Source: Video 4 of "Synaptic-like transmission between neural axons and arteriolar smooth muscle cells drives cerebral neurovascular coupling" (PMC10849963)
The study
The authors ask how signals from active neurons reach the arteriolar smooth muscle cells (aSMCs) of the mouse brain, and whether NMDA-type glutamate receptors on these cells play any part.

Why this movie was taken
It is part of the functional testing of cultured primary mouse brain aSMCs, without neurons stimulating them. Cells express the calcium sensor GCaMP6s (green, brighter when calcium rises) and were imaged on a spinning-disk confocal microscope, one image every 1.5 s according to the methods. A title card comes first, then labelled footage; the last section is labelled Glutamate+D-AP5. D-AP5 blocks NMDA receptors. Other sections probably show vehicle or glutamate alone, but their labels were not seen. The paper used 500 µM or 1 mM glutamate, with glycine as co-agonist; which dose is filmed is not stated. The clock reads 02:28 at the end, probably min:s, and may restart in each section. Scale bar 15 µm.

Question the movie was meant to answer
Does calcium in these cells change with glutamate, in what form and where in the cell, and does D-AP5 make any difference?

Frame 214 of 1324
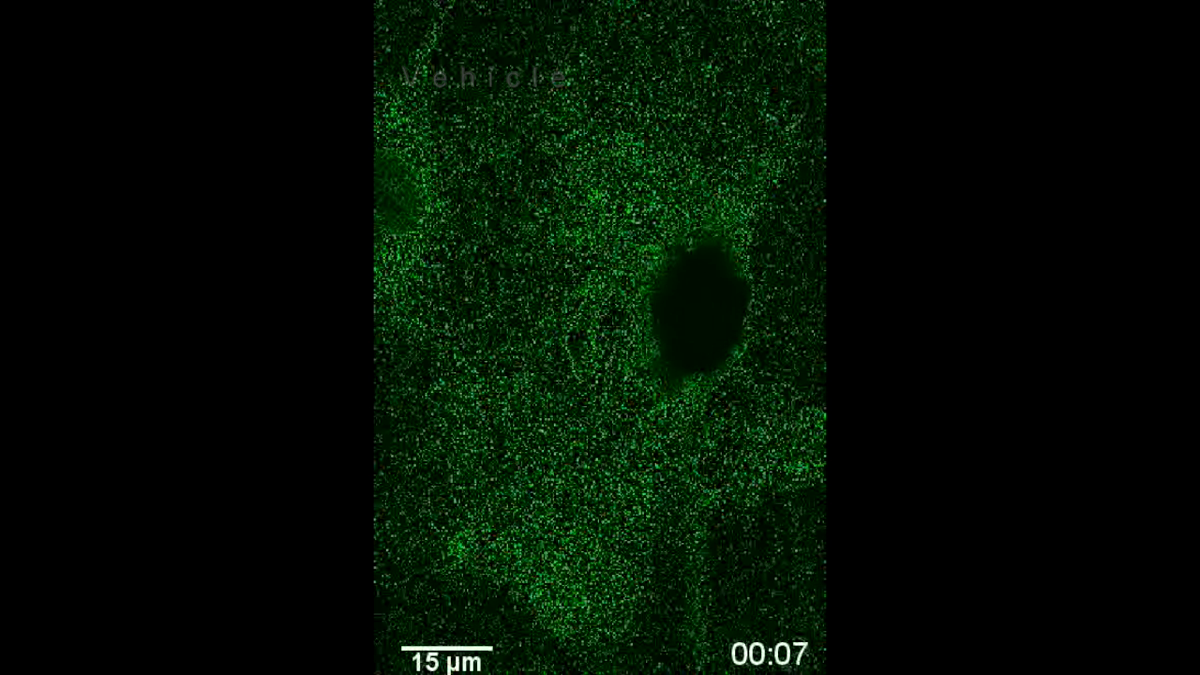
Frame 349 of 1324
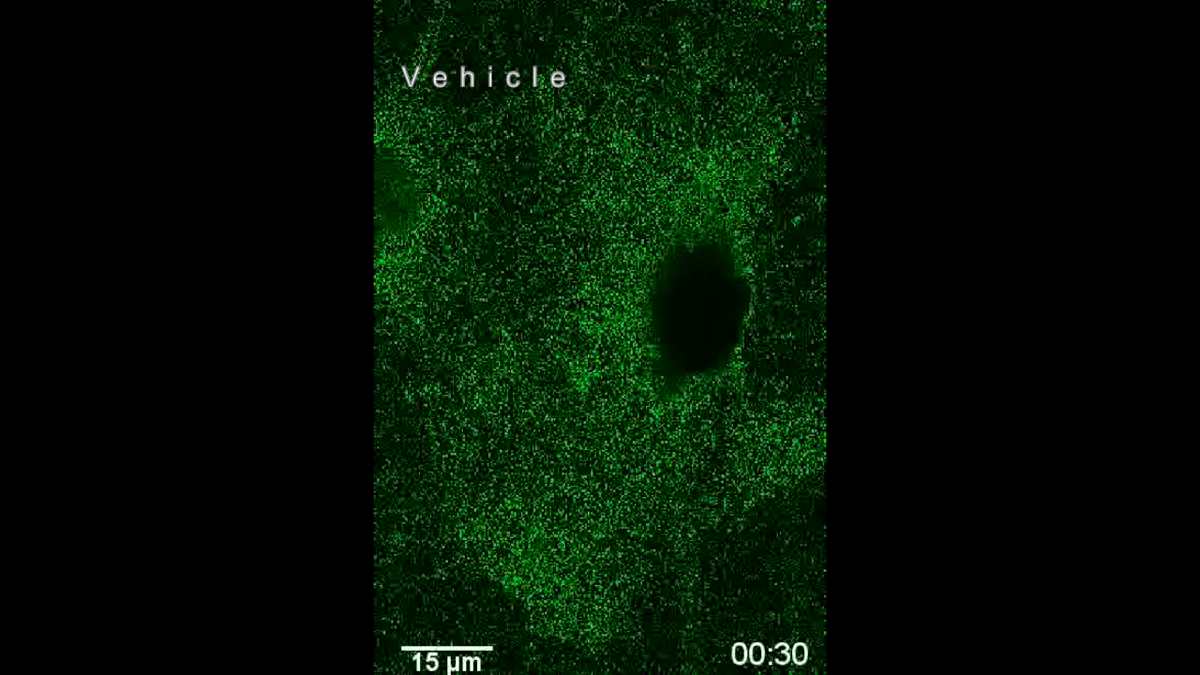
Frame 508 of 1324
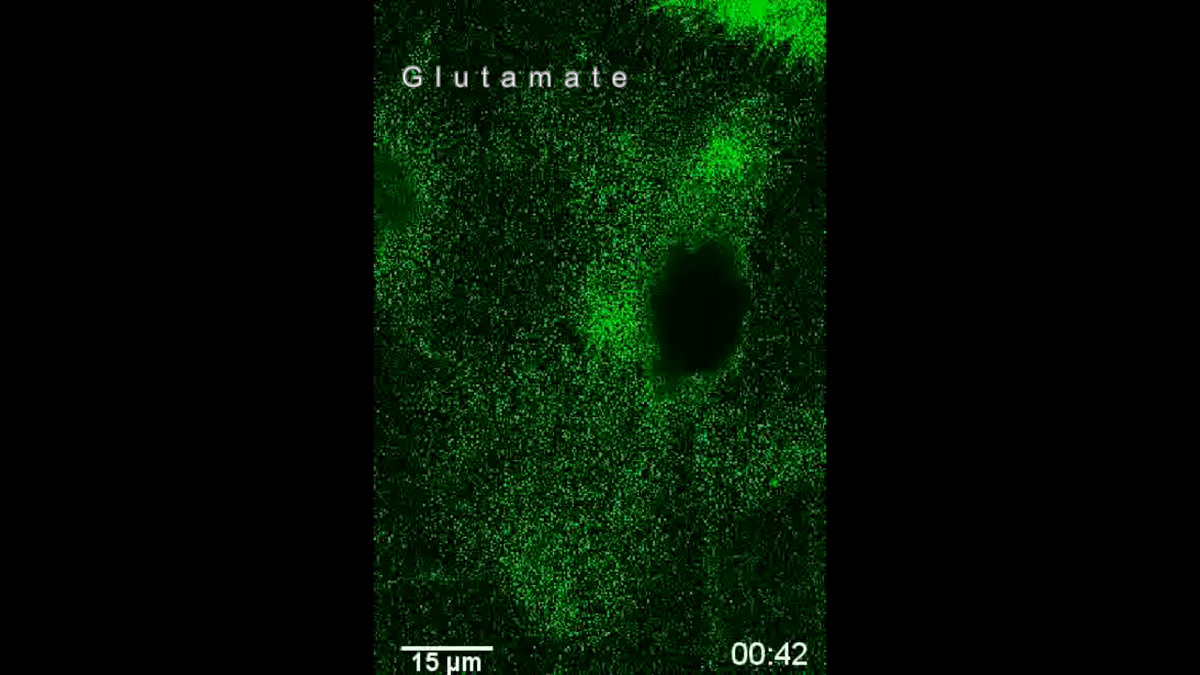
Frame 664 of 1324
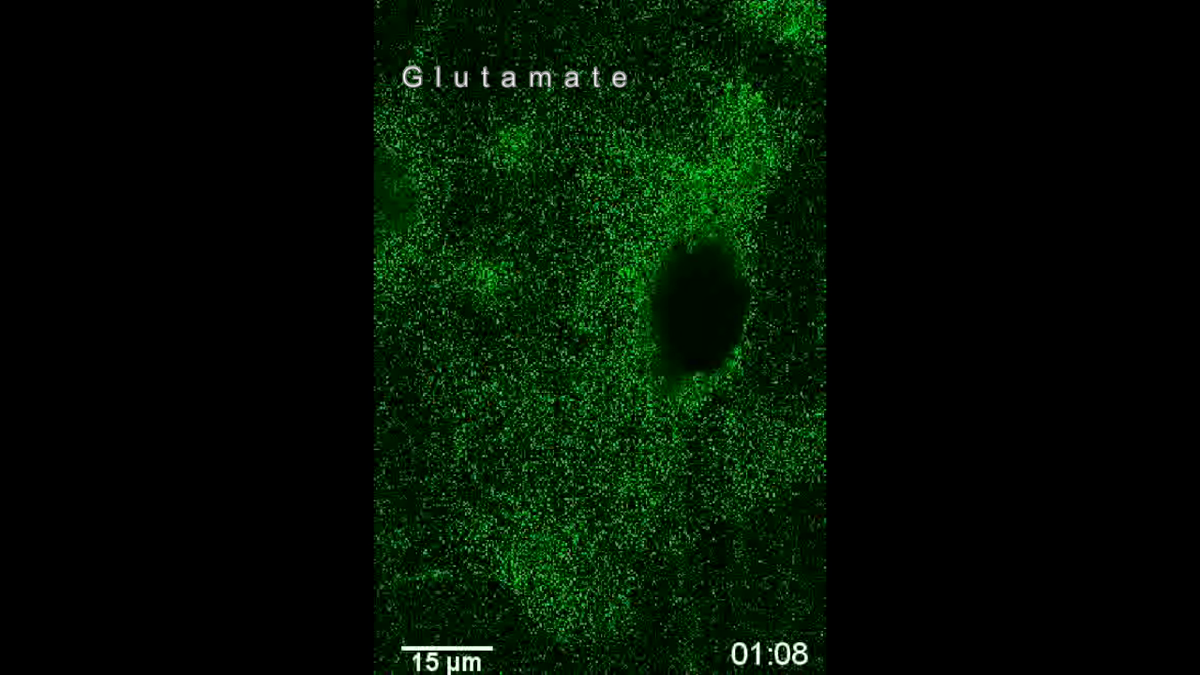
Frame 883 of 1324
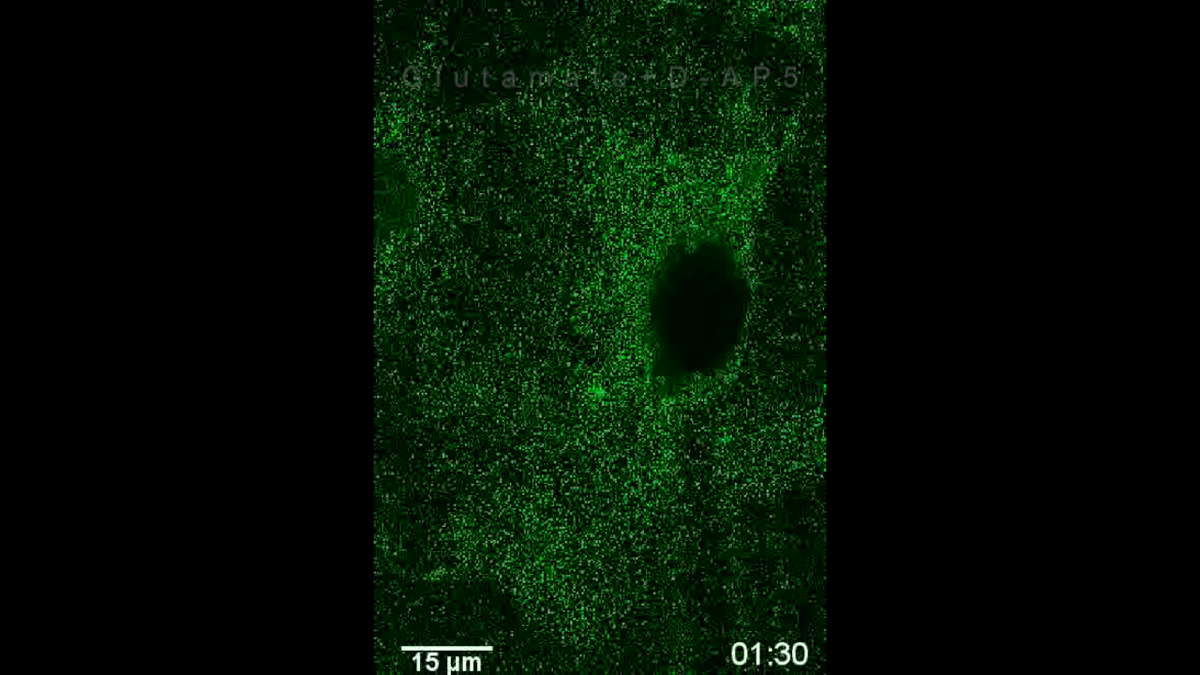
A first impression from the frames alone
The neighbour's flare starts first, and the muscle cell's most sustained rise lies in the part facing it. Seen: a bright speck shows at the field's edge by 00:33-00:34, while the marked cell has no focus. From 00:36 the neighbour flares, and in the same seconds a focus starts in the marked cell's upper corner, its region nearest the neighbour. This becomes the longest plateau in the cell, to about 01:05-01:08, extends toward the neighbour from 00:45, and declines as the neighbour dims. The flare's comb-like edge lies along the ragged tdTomato margin, so the cells may touch or interdigitate. Inference: part of the 'glutamate response' could be relayed from the neighbour by gap junctions, ATP or another released signal. Both cells may instead simply sense glutamate. The central and peripheral foci are farther away and harder to explain by relay.

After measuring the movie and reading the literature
Muscle cell's calcium rise spreads towards its neighbour
In one movie labelled glutamate, an unlabelled cell brightens slightly before or with a brain-artery muscle cell, but the muscle cell's signal at that border begins well inside the cell and moves towards the neighbour, which argues against spread through their contact; whether a released messenger links them was not tested.

No test of cause is possible here: the movie has no isolated cell, no coupling or ATP block, and only one border and one response. What follows concerns that single pair.

The culture mixes reporter-positive and reporter-negative cells, so an unlabelled calcium-reporting neighbour is expected. In the glutamate section a patch on the top edge is bright from the first image and may begin in the last vehicle image. The neighbour's main flare is visible at frame 466, but it and the muscle cell's corner both cross 3 SD at 472, so the main flare leads by 0-1 image. Corner and tip stay above half maximum for 29 and 28 images, like the neighbour (28) and longer than the left peripheral (12) or paranuclear (7) foci; a faint region above the oval lasts 36. The first reader's timing and duration largely hold.

The location does not. The focus begins 17-22 um inside the neighbour's bright edge. Measured in bands, onset runs 472, 478, 502, 508, 520, 544 from inside towards the border; only the 10-25 px band, which touches the flare's teeth, breaks the order at 514. Spread through contact predicts the reverse. The paranuclear focus, 51-64 um away, starts within one image of the corner with no front between, and that site had brightened in vehicle with the neighbour flat. Four of six responding sites, including one 52-65 um away, lose their late plateau within two images. These fit two cells answering one bath stimulus, which I put at 70%.

Several measurements go the other way. The top patch leads by at least three images. Neighbour and corner have matched durations and raw correlation 0.93. Two of six sites do not share the decay. The paper's own expression data show high P2rx1 and very low glutamate receptors in these muscle cells. From the top patch to the paranuclear focus the implied speed is 9-17 um/s, which overlaps the ATP-borne phase in cultured astrocytes. A released messenger is therefore untested, not refuted; electrical coupling is also open.

The paper's figure for this experiment counts events per muscle cell (vehicle 4, glutamate 5 per dose, D-AP5 5) and I found no neighbour analysis in the passages, figures and Reporting Summary opened. Relay between cells is well known in astrocytes and arteries. What remains is a modest caution about one movie: an unlabelled neighbour responded as early as the filmed muscle cell. Glutamate on isolated cells versus touching pairs, with gap-junction or P2 block, would decide.

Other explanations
A. Contact relay (gap-junction calcium or IP3). About 5%. For: abutting margins, near-simultaneous start, matched duration. Against: onset order runs from inside towards the border, 5 of 5 bands. Fast electrical coupling leaves no calcium front, so this form is untested by the order.
B. Released messenger such as ATP acting on sensitive internal sites. About 15%. For: top patch first; high P2rx1 in aSMCs; speed compatible; nearest edge need not light first. Against: no graded front reaching near before far regions; the paranuclear site also fired in Vehicle without the neighbour. Not tested pharmacologically.
C. Solution exchange or mechanical disturbance hitting both. About 9%. For: the patch may begin in the last vehicle image and paranuclear signal was raised there; no record of the exchange. Against: drift <=0.2 px.
D. Optical or display artefact. <1%. Dark strip between the signals, flat background ROI, same onset order after brightness correction for neighbour, corner and tip.

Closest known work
PMC5640625 (opened in passages), nearest: cultured astrocytes pass calcium rises to adjacent cells, about 23 um/s for the gap-junction phase and 9 um/s for the ATP phase. Same: adjacent cultured brain cells. Different: mechanical stimulus to one cell, clear outward order, blockers used.
PMC6169741 (opened in passages): smooth-muscle gap junctions carry calcium waves at about 2.6 mm/s in intact mesenteric artery. Relay between muscle cells is known.
PMC8050278 (opened in passages): functional NMDA receptors in cultured human pulmonary artery smooth muscle; supports direct sensing, no neighbour timing.
PMC3567057 (search abstract only): agonist-evoked waves from the cell's own stores in vascular smooth muscle.
PMC10849963 (source): same cells and drug, no neighbour analysis found.
Left as new: only the description of one border, where an unlabelled neighbour starts with or before the muscle cell and the muscle cell's rise spreads towards it.

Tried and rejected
My first speed argument (relay too fast for ATP) was withdrawn: timed from the top patch the speed is 9-17 um/s. 'All sites stop together' was narrowed to 4 of 6 and treated as suggestive; image 670 is itself dim (0.97 of baseline, against 1.04-1.07 in the images beside it), so falls were recomputed after brightness correction. Correlation does not discriminate: the far paranuclear focus correlates with the neighbour at least as well as the near corner after detrending (0.67 vs 0.59), through one shared onset. Vehicle correlations rejected as brightness trend (background r 0.65). D-AP5 comparison: tip +0.62, neighbour +0.29, corner -0.10, but late glutamate was already tip +0.39, neighbour +0.30, so most decay preceded the drug and this says little about D-AP5. Video 5 event detection returned mainly the neuron, clock digits and specks; no usable pair.

